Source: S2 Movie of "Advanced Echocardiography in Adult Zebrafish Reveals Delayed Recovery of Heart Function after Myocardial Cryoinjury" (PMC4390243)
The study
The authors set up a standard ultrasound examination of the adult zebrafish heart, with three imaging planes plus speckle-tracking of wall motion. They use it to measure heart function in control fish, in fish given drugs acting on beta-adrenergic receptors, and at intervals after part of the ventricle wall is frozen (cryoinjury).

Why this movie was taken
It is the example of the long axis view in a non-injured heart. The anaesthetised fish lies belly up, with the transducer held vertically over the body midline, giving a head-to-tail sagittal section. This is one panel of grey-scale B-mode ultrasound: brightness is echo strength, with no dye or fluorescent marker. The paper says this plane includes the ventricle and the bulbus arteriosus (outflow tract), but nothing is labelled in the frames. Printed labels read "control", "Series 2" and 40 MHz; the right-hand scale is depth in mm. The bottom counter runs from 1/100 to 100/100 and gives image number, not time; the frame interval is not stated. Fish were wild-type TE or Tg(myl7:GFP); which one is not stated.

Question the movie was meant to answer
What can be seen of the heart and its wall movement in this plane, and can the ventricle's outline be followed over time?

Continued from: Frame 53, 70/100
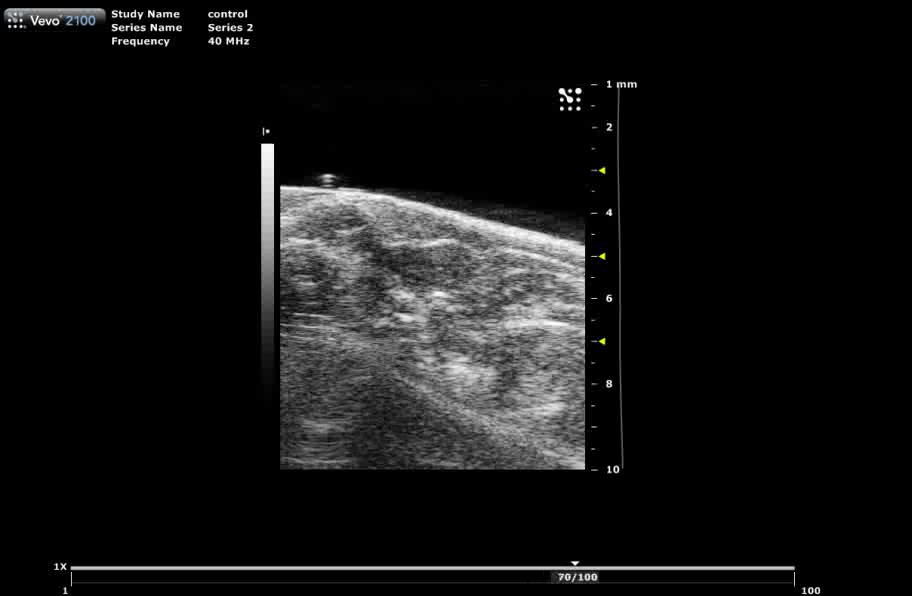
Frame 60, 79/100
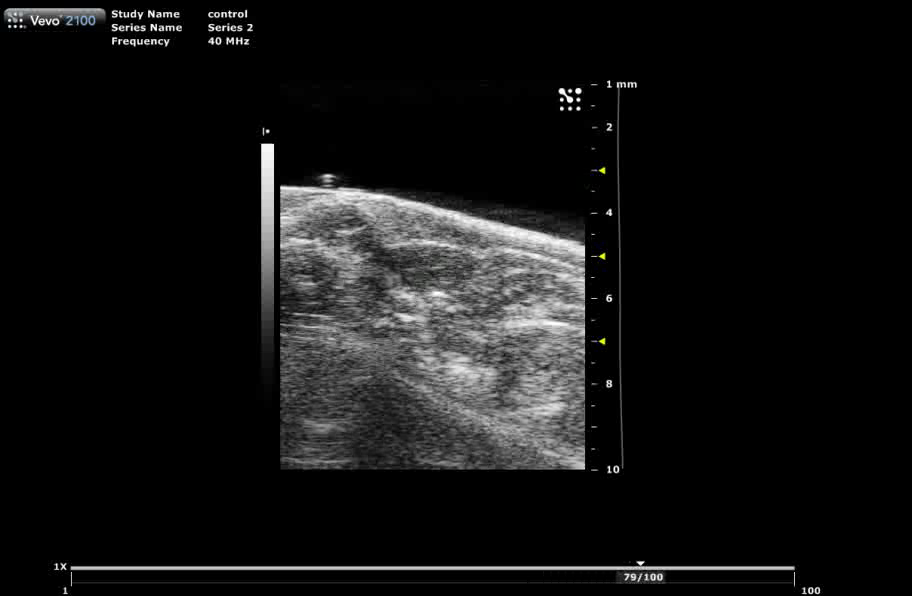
The ventricle probably finishes ejecting and settles into its quiet phase again. Between images 71 and 74 the middle of the ventral echo drops inward by about 0.1 mm, and the wavy line becomes a smooth arch. The extra echoes in the far, apical half of the chamber fade, so an even dark lens lies beneath. From image 75 to 79 the arch holds its place, with the body wall and deep reflectors still.

The middle of the wall thus moves in about five images after the end near the gap, the same order as in the first beat. It settles some ten or eleven images after the fullest state, as it did after images 2–3 and 29–30. The operators' trace reached its smallest size at this same step near image 39, so it most likely marks the end of emptying, with relaxation following. The arch can be followed over time; the ventricle's dorsal border still cannot, and part of the lens may be a filling atrium.

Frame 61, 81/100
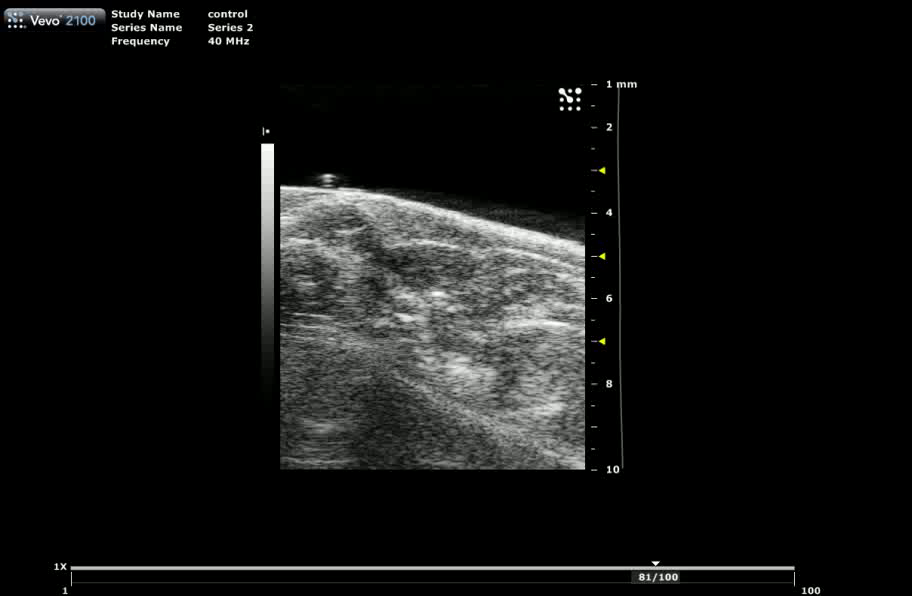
The ventricle probably stays in its quiet, relaxed phase, with no filling or ejection resolvable between images 79 and 81. The echo-poor lens keeps its length and its roughly 0.7 mm depth, still tapering toward the dark oblique gap. Its ventral arch stays near 4.7 mm, and the bright tissue dorsal to it stays near 6 mm. Speckle looks crisper across the whole field, including the still body wall and deep tissue, so this is a video refresh rather than blood or trabeculae changing.

Relaxed myocardium with little net inflow, waiting for the next atrial contraction, would look like this. Stillness cannot show how much of the lens is ventricle and how much a full atrium. The last two beats were about 27 and 34 images long, so if the rhythm stays within that range, rounding from atrially driven filling should return at about images 90–97.

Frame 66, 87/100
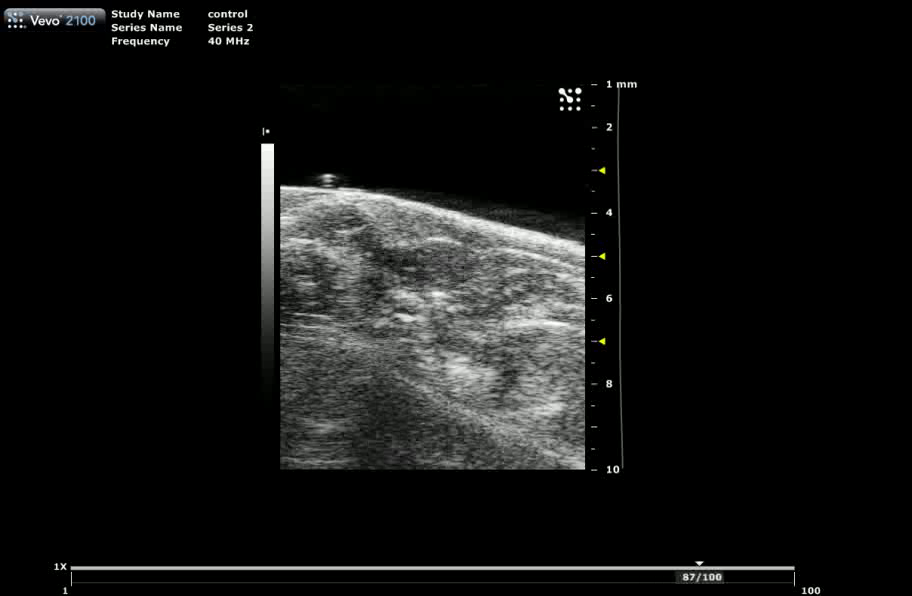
The ventricle probably leaves its quiet phase and receives late, atrially driven filling again. The ventral arch holds still through image 83 and has begun to move outward by image 85. By image 87 it has shortened to a brief segment bulging outward by about 0.1 mm, over a rounder space. The body wall and deep reflectors keep their depth, so the change belongs to the heart. Blood pushed between relaxed trabeculae would produce this, although the faint tint in the chamber is a video effect and makes its texture weak evidence. Early ventricular contraction could also round the chamber.

This shape closely resembles images 2, 29 and 63. It comes only about 24 images after image 63, sooner than either earlier interval of about 27 and 34, and after a rest of only about nine images. The interval therefore varies mainly through the rest, as delayed or early firing of the pacemaker would cause. If filling is nearly complete, the end of the wall near the gap should draw inward within several images.

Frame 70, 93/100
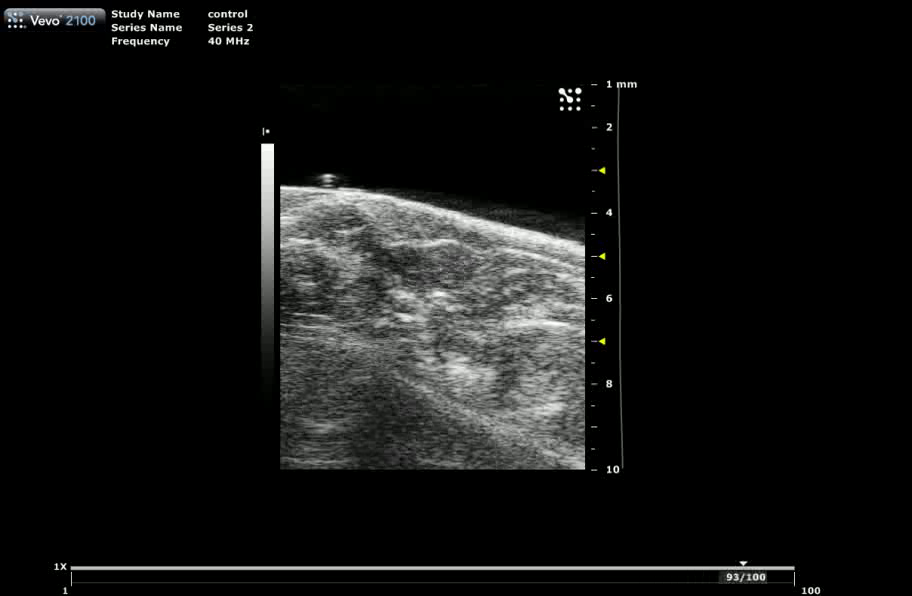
The ventricle has probably moved from its fullest state into ejection, as expected after the late filling at image 87. From image 87 to 93 the ventral echo draws inward by about 0.12 mm at the end near the dark oblique gap, while its middle and apical parts stay out. The short bulge becomes a nearly continuous wavy line, and the body wall and the reflectors near 6 mm hold still. The far, apical half of the chamber also brightens with fine echoes. Myocardium shortening from the presumed base, with trabeculae crowding together, would explain both, although video smoothing there weakens the texture evidence.

The same shape followed rounding by images 6 and 70, so the wall sequence repeats. It takes about six images or so after each fullest state, whereas the preceding rest shortened from about 20 images to nine. The amount of blood leaving is still not shown, because the ventricle's dorsal border cannot be found in the echoes.

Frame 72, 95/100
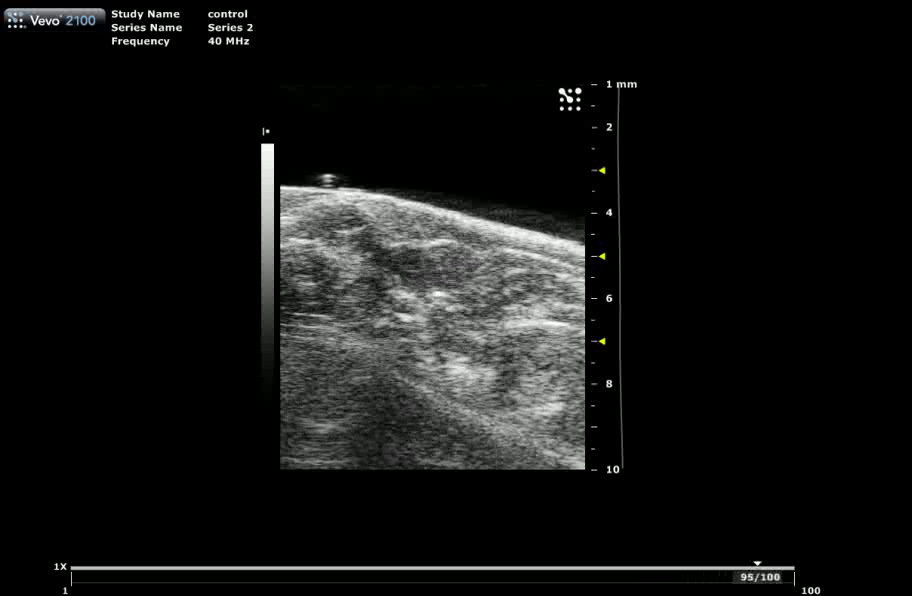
The ventricle is probably near the end of ejection, and little moves between images 93 and 95. The wavy ventral echo keeps its shape: its end near the dark oblique gap stays inward, apart from a rebound of perhaps 0.02 mm, and its middle and apical parts are still held out. The dorsal reflectors near 6 mm hold still. The far half of the chamber keeps its extra echoes, and the space near the gap is no darker than speckle flicker allows, so there is no sign yet of relaxation.

Myocardium still holding its shortened state would look like this, although video smoothing covers part of the chamber. Image 95 comes eight images after the fullest state at 87, matching image 71, just before the middle of the wall dropped inward. If this beat follows the last, the line should smooth into an arch within the next few images.

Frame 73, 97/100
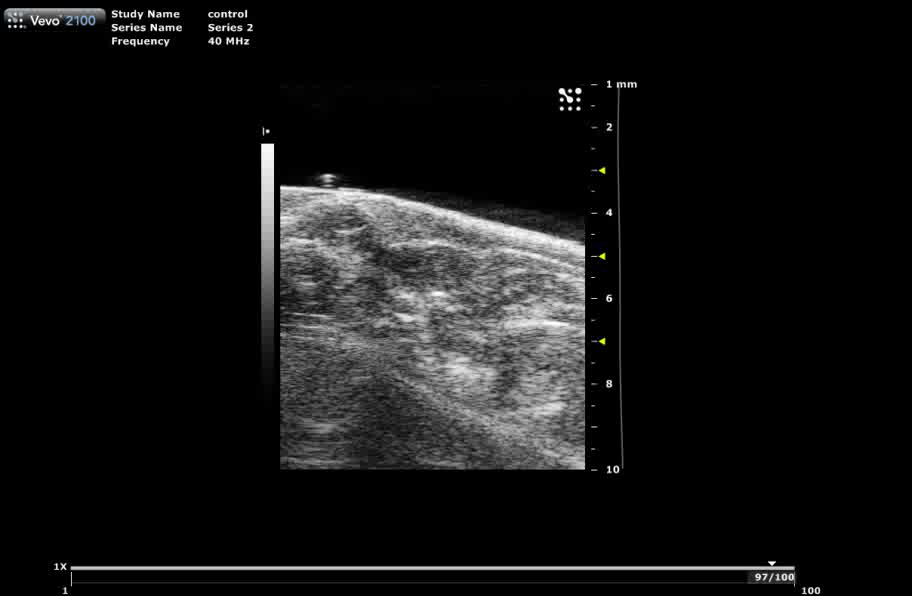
The ventricle is probably finishing ejection. Between images 95 and 97 the apical part of the ventral echo moves inward by about 0.06 mm, while its middle has barely started to follow and its end near the dark oblique gap is already in. The dorsal reflectors near 6 mm and the body wall hold still. The inward motion has therefore passed from the presumed base to the apical part of the wall over several images.

The extra echoes in the far half of the chamber have also faded, as they do when the lens returns. The picture sharpens everywhere at image 97, including still tissue, so this texture change is weak evidence on its own. The darkest pocket lies near the gap, where the space is dark throughout the cycle, so it does not show blood re-entering there first. A smooth arch should follow if the earlier beats are a guide.

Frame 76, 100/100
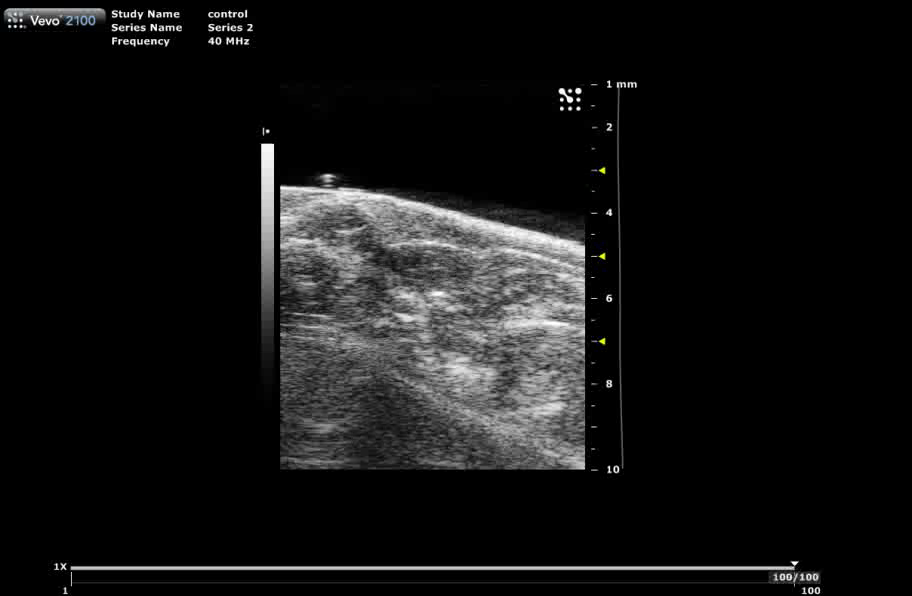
The ventricle reaches its resting shape again, probably at the very end of ejection and the start of relaxation. Between images 97 and 98 the middle of the ventral echo drops inward by about 0.08 mm, and by images 98–100 the line is a clear, smooth arch over a tapered dark lens. The dorsal reflectors stay near 6 mm and the body wall does not move. The wall moves inward as the lens appears, so the lens is not good evidence of blood entering; easing trabeculae, or a filling atrium dorsal to the ventricle, could both contribute to it.

The smooth arch returns about 10–11 images after the fullest state in all four beats: near images 2–3, 29–30, 63 and 87. The active part of the beat therefore looks nearly constant while the rest before it varies, although frame timing is unknown.

The ventral outline can be followed through repeated beats. The dorsal border, and hence the amount emptied, still depends on the operators' trace.

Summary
The zebrafish ventricle fills from one atrium, then its muscular wall and inner trabeculae contract and push blood through the elastic bulbus toward the gills. Here the ventricle, placed by the operators' trace, lies beneath a ventral echo near 4.7 mm depth and beats four times while the body wall stays still.

Each beat has the same order. The ventral wall bulges outward by about 0.1 mm, near images 2–3, 29–30, 63 and 87, probably as the atrium contracts. It then draws inward first at the end near the dark oblique gap, the presumed base (by images 6, 33, 69 and 93), while the far half of the chamber brightens with echoes in the untraced beats, as crowding trabeculae might cause. Last, the middle and apical wall drops inward (images 10–13, 37–39, 71–74 and 97–98) and a smooth arch rests over a dark lens. The operators' trace shrinks from 0.39 to about 0.2 mm² over images 30–39, so the final drop probably ends ejection. Fullest states are about 27, 34 and 24 images apart, so the rhythm is not fixed. Flow and valves are invisible here. In a Doppler recording of another control fish from the study, a tall inflow wave comes just before outflow, and only a small one after it, which supports this order.

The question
The movie answers it partly. The ventral border can be followed through all four beats: a short bulge when fullest, a wavy line during ejection and a smooth arch at rest, with travel of about 0.1 mm. A closed outline exists only while the operators' trace is present, from images 30 to 39. It shortens mainly at its apical tip, by nearly 0.3 mm, and its depth falls by about 0.13 mm, shared by both borders; the stated ejection fraction is near 69%. I could not find its dorsal border independently. The atrium and bulbus are not labelled or clearly bounded. In other zebrafish they lie dorsal and dorsocranial to the ventricle (PMC5278526), so parts of the dark space outside the trace may belong to them.

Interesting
1. The rest before filling varies (about 12, 20 and 9 images), while the time from fullest state to resting arch stays at 10–11. The control Doppler recording shows the same: the small second inflow comes about 0.32 s after the large one, yet beats are 0.7–0.9 s apart. Pacemaker timing probably varies, as anaesthetised adult zebrafish have a more variable rhythm than mice and humans (PMC7219707). Confidence is moderate to high for the pattern, lower for the cause. Simultaneous ECG at different anaesthetic doses would test it.

2. The ventral wall moves inward near the presumed base about five to seven images before its middle. Base-to-apex activation, found by optical mapping in adult zebrafish (PMC3439475) though disputed by other studies, would produce this; rotation of the heart through the plane is the alternative. Confidence is moderate for the order, low for the cause. Speckle tracking with faster imaging, or voltage imaging in the same hearts, would separate them.

3. During each rest the arch is still, but a short echo inside the dark space near the gap creeps toward the ventral wall, by about 0.1 mm in the longest rest, then moves back dorsally as the ventricle fills and ejects. It may be the atrioventricular junction or atrial wall, pushed by an atrium that fills slowly and empties quickly. Confidence is low, because the echo is not identified. Colour Doppler in this plane, or matched histology, would test it.

